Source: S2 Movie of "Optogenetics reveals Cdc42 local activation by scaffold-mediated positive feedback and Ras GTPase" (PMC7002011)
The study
The authors set up a blue-light system in rod-shaped Schizosaccharomyces pombe cells to control where the polarity GTPase Cdc42 acts. CIBN is anchored at the plasma membrane by a RitC helix; CRY2PHR-mCherry, fused to Cdc42 lacking its own membrane anchor (CAAX box), is designed to bind CIBN under blue light.

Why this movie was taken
It is a proof-of-principle test of the tool. Two strains are mixed on one agarose pad: OptoQ61L, carrying constitutively active (GTP-locked) Cdc42, and OptoWT, carrying wild-type Cdc42. Left panel: merge of bright-field, GFP and UV channels; OptoQ61L cells are labelled blue (CIBN-mTagBFP2) and OptoWT cells green (CIBN-GFP). Right panel: RFP channel, magenta, showing the CRY2PHR-mCherry-Cdc42 fusion in both strains. Blue light was given every 10 min. The printed clock runs from 00:00 to 11:00 (h:min) over 12 frames, so probably about 1 h per frame. Scale bar 2 µm.

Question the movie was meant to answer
Under repeated blue light, how do the mCherry signal and the growth and shape of cells behave over hours in each strain?

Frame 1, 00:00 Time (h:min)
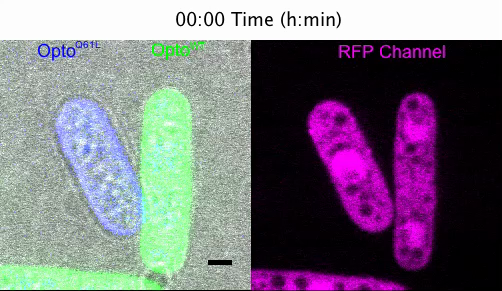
Fission yeast stays rod-shaped because GTP-bound Cdc42 is normally confined to the cell poles, where it directs actin cables and exocytosis so that wall is added only there. GEFs switch Cdc42 on, GAPs switch it off, and a lipid anchor at its CAAX box holds it on membranes. Here the fused Cdc42 has lost that anchor, so it should reach the plasma membrane only when blue light makes CRY2PHR bind CIBN. Q61L cannot hydrolyse GTP, so recruiting it all around the cortex should override polar confinement; recruited wild-type Cdc42 still answers to GEFs and GAPs, making OptoWT the control for light and recruitment.

At the start, the system looks essentially undimerised. CRY2PHR-mCherry-Cdc42 fills the cytosol in both strains and concentrates in nuclei, with no clear rim at the cortex; the round gaps are probably vacuoles. The nuclear enrichment probably comes from the CRY2PHR-mCherry part, since the paper's Opto control, probably CRY2 without Cdc42, shows it too. Both cells are straight rods with rounded poles. The OptoQ61L cell is somewhat stouter (about 4.0 against 3.5 µm), which could be ordinary variation or slight leak in the dark, so its own width is the baseline for later changes. It has one central nucleus, as in interphase, whereas the longer OptoWT cell has two widely separated nuclei and no clear septum, placing it late in mitosis, before division.

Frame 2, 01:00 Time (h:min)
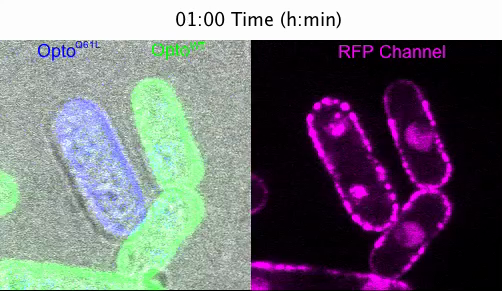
Repeated blue light has moved the Cdc42 fusion to the cortex in both strains. CRY2PHR-mCherry has left the cytosol for a beaded rim, as expected if CRY2 binds CIBN and also self-clusters; other work puts this recruitment at about a second (PMC7565336), so it probably happened early in the interval. The remaining nuclear signal is probably protein out of CIBN's reach. Since both strains recruit, any later shape difference should reflect Cdc42's nucleotide state.

The OptoWT cell has divided into two separating, uninucleate rods, bent at their new ends; together they exceed the mother's length, so growth continued. Their rims are faint at the old poles but beaded along the sides and new ends. Polarised secretion probably inserts fresh membrane at growing old ends and sweeps clusters away, as shown elsewhere for CRY2-CIBN clusters in fission yeast (PMC10078680). OptoQ61L has clusters around both poles and sides, consistent with losing a focused secretion zone.

OptoQ61L has neither lengthened nor widened measurably: it is still about 11.5 µm long and 3.6 µm wide between its rims. Two compact nuclear-like bodies suggest mitosis, during which elongation normally pauses, so a polarity defect is not yet proven.

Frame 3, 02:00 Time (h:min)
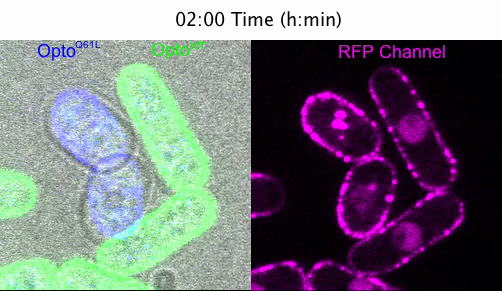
The OptoQ61L cell has completed cytokinesis, which supports the earlier reading of mitosis. Active Cdc42 at the cortex has therefore not blocked division. Its two daughters, hinged at the new ends, are short ovals about 7 µm long and 3.8-3.9 µm wide, only slightly wider than the mother's 3.6 µm, so any added girth is small so far. It would fit GTP-locked Cdc42 recruiting its effectors along the sides too, dispersing exocytosis and wall synthesis that poles normally monopolise. Rounding of new ends after septation explains much of the stubby look.

The OptoWT daughters are the contrast: each has lengthened by roughly a fifth at nearly constant width, with a central nucleus as in interphase. Their cortical beads persist mainly along the sides and remain weak at the old poles, as expected if endogenous polarity still directs growth there.

The upper OptoQ61L daughter holds several intense internal bodies rather than one smooth nucleus; these may be CRY2 clusters, so the earlier bodies may not have been whole nuclei.

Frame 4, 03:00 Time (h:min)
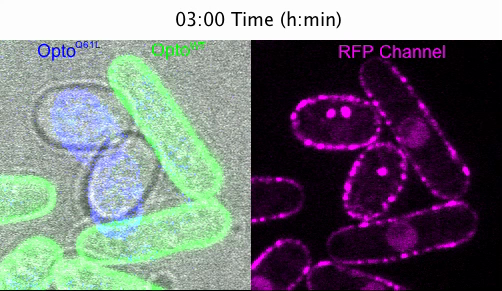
The OptoWT cells keep their polarity while recruiting Cdc42 to the cortex. Each lengthens by nearly another fifth at almost constant width, with a single nucleus as in interphase. Their clusters persist along the sides. In the lower cell both ends are now faint, the new end having lost its earlier beads, whereas the upper cell still carries beads beside its new end. Clusters of CRY2 and CIBN are swept from sites of secretion in fission yeast (PMC10078680), so the lower cell has probably begun to grow at both ends, although a single optical section cannot prove it.

The OptoQ61L daughters swing around their contact, and the upper one grows in girth rather than length, from about 3.8 to 4.1 µm wide at about 7 µm long; the lower hardly changes. Active Cdc42 clusters surround most of each cortex, so dispersed secretion best explains growth that widens the cell. Pressure from the elongating neighbours probably helped turn them. The mTagBFP2 image is offset from the bright-field outlines, so it cannot report CIBN redistribution here.

In the lower OptoQ61L daughter, a weak internal spot has become an intense focus as the diffuse nuclear haze faded; the upper daughter now has two compact foci. This strengthens the CRY2-clustering interpretation, though OptoWT nuclei remain smooth for reasons not shown.

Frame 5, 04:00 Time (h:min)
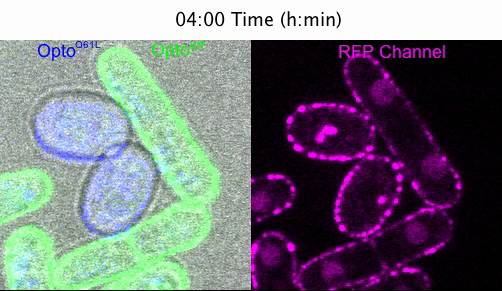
The OptoWT cells have come round the cell cycle about three hours after separating, so cortical recruitment of wild-type Cdc42 has blocked neither growth nor division. Each lengthens by only about a tenth at nearly constant width and has replaced its single nucleus with two smaller, well-spaced ones, the outcome of fission yeast's closed mitosis. The lower cell is further along: CIBN-GFP, and more faintly the Cdc42 fusion, crosses its middle, so membrane has grown in with the septum. The slower elongation fits the usual switch of Cdc42 and secretion from poles to division site. In the upper cell, beads now reach nearer the new end and thin at mid-cell, perhaps the same switch, although focus could contribute.

The OptoQ61L daughters show no division and go on widening, both to about 4.2 µm; the lower also regains length, while the upper stays near 7 µm. Growth around the flanks as well as the ends is what dispersed secretion would produce. They were born later, so no delay can be inferred. The upper cell's two foci now touch in an irregular aggregate, as coalescing CRY2 clusters might.

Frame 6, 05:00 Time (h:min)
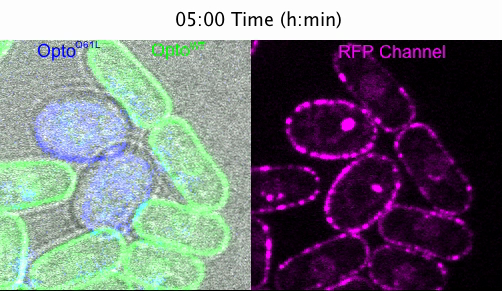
The OptoWT cells have finished the division seen under way at 04:00. Both binucleate rods are now pairs of separate daughters, confirming that the upper cell was also heading for cytokinesis. The daughters bend apart at their new ends and carry beaded Cdc42 fusion on those ends, repeating the first division, so cortical wild-type Cdc42 still permits polar growth followed by division-site assembly. Most are narrow rods about 8 µm long, but the lowermost right-hand daughter is short and stout, nearly 4 µm wide, so girth alone does not separate the strains perfectly.

The OptoQ61L cells remain undivided ovals and both widen again, to about 4.5 µm, at a steady 7 µm length, consistent with secretion spread around the cortex. At 3–4 h old they are close to the OptoWT cycle time, so a delay is possible but unproven.

In the upper OptoQ61L cell the touching foci have become one compact round body, probably by coalescence. In OptoWT, nuclear haze has faded, the left neighbour now has discrete internal foci, and a short bar has formed at the edge of the haze in a right-hand daughter. Clustering is therefore probably not exclusive to Q61L; continued recruitment or clustering could deplete this pool, although focus may contribute.

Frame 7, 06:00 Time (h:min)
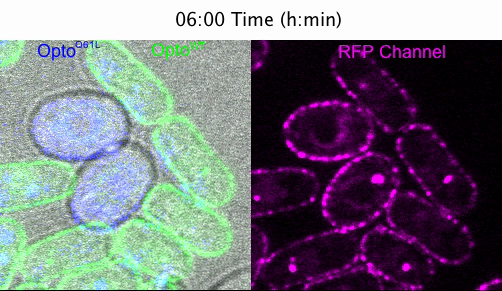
Growth has slowed sharply in both strains. The two newborn OptoWT rods on the right stay at about 8 µm, whereas the daughters of the first division gained about 2 µm in a comparable hour; one swings alongside its neighbour rather than lengthening. Cortical wild-type Cdc42 did not prevent fast growth earlier, so something shared, such as crowding, nutrients or accumulated light, is more likely. The OptoQ61L cells also stop widening, at about 4.5 µm, and stay undivided ovals with clusters around most of the cortex. Their age of 4–5 h therefore cannot be read as a delay specific to active Cdc42.

The internal pool changes more. Several OptoWT cells now carry bright, compact foci where there was weak nuclear haze, firmly supporting CRY2 clustering as independent of Cdc42's nucleotide state. The lower OptoQ61L cell's focus has enlarged, while the upper cell's has vanished, leaving a diffuse crescent beside a dark round space. Its cluster may have dissolved between light pulses, since CRY2 association reverses in darkness, but the sharper bright-field outlines indicate a focus shift that could also hide it. The space is probably a large vacuole, though a nucleus depleted of fusion protein is possible.

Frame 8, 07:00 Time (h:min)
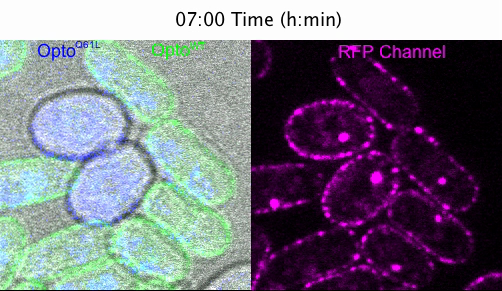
Growth stays arrested in both strains. The right-hand OptoWT rods remain near 8 µm and the OptoQ61L ovals near 7 by 4.5 µm. The left neighbour's tip, which carried beads, is now almost bare and has moved forward by at most 0.2 µm, so some polar secretion may persist there, although the rim is also hazier and focus may contribute. The lower-right rod likewise keeps one end thinly beaded, while the rod above it still has large clusters at the end facing its sister. The OptoWT cells therefore still tend to hold clusters off some poles, with little elongation to show for it.

The OptoQ61L cells keep beads around most of the cortex, with no comparable bare zone. They remain undivided at 5–6 h old, beyond the 3–5 h bracket for the OptoWT cycle, but because OptoWT growth has stalled over the same hours this is not evidence of a strain-specific delay.

The upper OptoQ61L cell again shows a compact focus and its crescent has become patchy haze. This makes a focus shift likelier than dissolution at 06:00, although reassembly within the hour remains possible.

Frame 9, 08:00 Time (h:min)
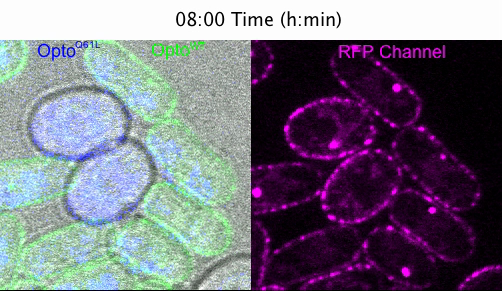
The OptoWT cells remain undivided, with no measurable elongation, and none shows a septum at 3–4 h old. Crowding, nutrient limitation or repeated light could be holding back growth, and the same stall prevents attributing the OptoQ61L cells' missing division to active Cdc42. The left neighbour's tip, almost bare at 07:00, now carries beads along one side closer to the end, whereas the lower-right rod's outer end is still thinly beaded. Clusters may be creeping back as polar secretion weakens in one cell and not another, or the earlier bareness was partly focal.

The OptoQ61L cells stay broad, undivided ovals at 6–7 h old, still beaded around most of the cortex, with at most slight enlargement. The upper cell's dark round space reappears with its focus at the edge, suggesting a lasting compartment, vacuole or nucleus. The lower cell's large focus has vanished, through movement out of plane or dissolution. The uppermost OptoWT cell instead gains a focus as its nuclear haze fades, again independent of Q61L.

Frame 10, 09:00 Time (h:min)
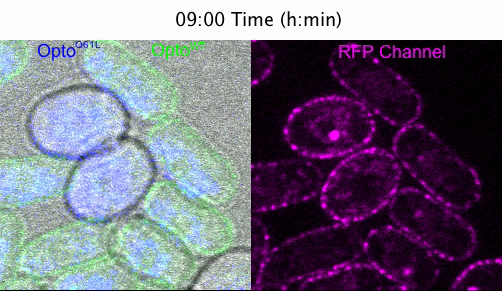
Growth remains arrested in both strains, yet their shapes still differ. The OptoWT rods show no measurable elongation or visible septum and are about 3.3–3.7 µm wide, against 4.6 µm in the OptoQ61L ovals; the exception is the squeezed lower-right OptoWT cell, at about 4 µm. At 4–5 h old the OptoWT cells are reaching the upper end of their previous cycle time, so a general arrest from crowding, nutrients or light looks likelier. The OptoQ61L cells, now 7–8 h old, stay undivided with clusters around most of the cortex; with OptoWT growth stalled over most of that life, their missing division cannot be credited to active Cdc42.

The internal foci change in both directions. The uppermost OptoWT cell and the left neighbour lose theirs, and two lower-right OptoWT cells keep only dimmer remnants, while the upper OptoQ61L cell's focus persists, compact and now surrounded by patchy haze. Several cells dimming together suggests a small focus shift, though CRY2 clusters partly dispersing between pulses could also contribute. That cell's dark space now looks smaller, so its identity remains unsettled.

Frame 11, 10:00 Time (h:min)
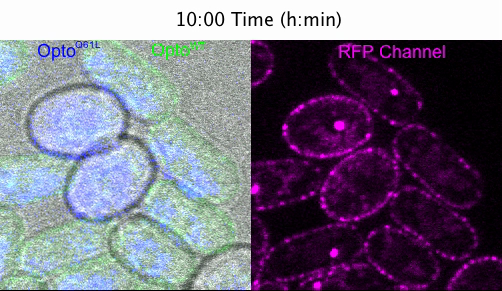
The OptoWT cells have now outlasted their earlier 3–5 h cycle: at 5–6 h old they show neither measurable elongation nor a septum, so arrest now clearly reaches the cell cycle as well as growth. Crowding, nutrient depletion or repeated light could cause it, and the movie cannot separate these. The lower-right rod's outer end, thin in beads until 08:00, is now about as densely beaded as its sides. Secretion normally sweeps such clusters away from poles (PMC10078680), so this fits polar secretion fading, although focus could contribute. Shape remains the main difference: most OptoWT cells stay narrow rods, while the OptoQ61L cells, 8–9 h old, remain undivided ovals with Cdc42 clusters around most of the cortex. With growth halted, neither shape would be expected to change much.

The internal foci reappear in the uppermost OptoWT cell and left neighbour, and emerge in lower-left OptoWT cells, while the remnants in two lower-right cells disappear. The upper OptoQ61L cell keeps its focus, slightly displaced. Such opposite changes make the single focus shift favoured at 09:00 insufficient; long-lived CRY2 clusters probably drift through the optical section, although dissolution and reassembly between hourly images remain possible.

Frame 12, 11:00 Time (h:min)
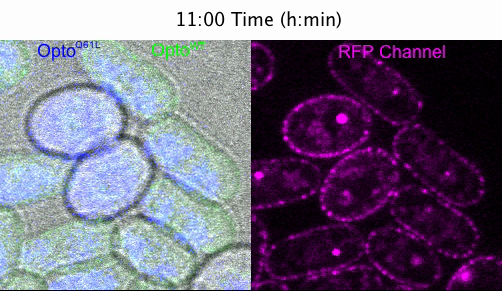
Both strains are still holding Cdc42 at the cortex after 11 h of pulsed blue light, but growth and division remain stalled. No cell shows measurable elongation or a septum: most OptoWT cells, 6–7 h old, are still narrow rods, and the OptoQ61L pair, 9–10 h old, are undivided ovals beaded around most of the cortex. The shape difference therefore rests on the early hours, when both strains recruited Cdc42 but only OptoWT kept growing as rods. That fits GTP-locked Cdc42 dispersing secretion, although secretion itself is not labelled here.

Inside the OptoWT cells, which carry no mTagBFP2, UV-channel signal has risen again, almost to the level in OptoQ61L. Autofluorescence from cells under metabolic or light stress is one possible source.

The upper OptoQ61L cell and three OptoWT cells keep compact foci, while spots emerge in the right-hand OptoWT cells. The lower OptoQ61L cell regains a weak focus within a rounded haze. In the left neighbour and upper OptoQ61L cell, the focus lies apart from the haze; if that haze is nuclear, these clusters are cytoplasmic, so my suggestion that foci draw down the nuclear pool may not apply to all of them.

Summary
Fission yeast stays rod-shaped because active Cdc42 normally confines secretion and wall growth to the poles. Here blue light brings a Cdc42 fusion lacking its own anchor to membrane-bound CIBN. At 00:00 the fusion was cytosolic and nuclear, and both strains were rods. By 01:00 it had moved to the cortex as beads in both.

OptoWT cells kept growing as rods, divided by 01:00 and again by 05:00, lengthening from about 9 to over 12 µm at a width near 3.2 µm before slowing for mitosis and septation at 04:00. The OptoQ61L cell divided by 02:00, but its daughters became broad ovals: width between the rims rose from about 3.6 µm in the mother to 3.8–3.9 µm at 02:00 and 4.5 µm at 05:00, at a nearly constant 7 µm length. GTP-locked Cdc42 probably spread secretion and wall synthesis around the cortex, although neither was labelled. From 05:00–06:00 growth nearly stopped in both strains and no followed cell divided again, while cortical beads persisted to 11:00. Compact internal foci, probably CRY2 clusters, came and went in both strains.

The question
The movie answers this partly. Recruitment is clear: the fusion goes from cytosolic at 00:00 to cortical by 01:00 in both strains and is still there at 11:00. The shape difference is also clear, developing at 02:00–05:00: OptoWT elongates at nearly constant width and divides, while OptoQ61L widens without lengthening. Because both strains recruit Cdc42, its nucleotide state is the best explanation. Population measurements of these constructs in light agree: Q61L cells become wider and shorter, whereas wild-type Cdc42 leaves shape unchanged because GAPs counter its weak activation at the sides (PMC7565336).

The movie does not settle light dependence, since it has no dark OptoQ61L control, or mechanism. OptoQ61L evidence comes from one mother, already slightly stouter than OptoWT, and two daughters, and one crowded OptoWT daughter is also stout, about 4 µm wide. The daughters' missing second division does not show a delay, because OptoWT growth stalled before one OptoWT cycle time had clearly passed.

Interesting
First, at 01:00–03:00 OptoWT beads line the sides while growing poles are faint, at roughly 0.3–0.6 of the side signal. Membrane flow from polar secretion is known to sweep CRY2-CIBN clusters away (PMC10078680), and the paper's Opto control, probably without Cdc42, also thins at some poles. The beads may therefore report secretion: OptoQ61L shows no consistently bare pole, and one OptoWT end refills by 10:00, after growth has stalled. Confidence is moderate, because focus shifts. Test with z-stacks and an exocytosis marker in the same cells.

Second, the nuclear haze is replaced by compact foci in both strains (05:00–11:00 in OptoWT, earlier in OptoQ61L). CRY2 self-clustering is likely; whether the foci are nuclear, vacuolar or cytoplasmic is uncertain. Test with nuclear and vacuolar markers, fast z-stacks through light–dark cycles, and an oligomerisation-reduced CRY2.

Third, UV-channel signal rises severalfold inside OptoWT rods, which lack mTagBFP2, from 05:00 to 11:00, as growth stalls and CIBN-GFP fades by about half. This could be autofluorescence, perhaps NAD(P)H or vacuolar material, reflecting metabolic stress or nutrient limitation. OptoQ61L signal stays nearly level from 07:00, so display scaling alone is an unlikely cause, but confidence in the source is low. Test with untagged cells under fixed exposure, with and without light, and with fresh medium by microfluidics.

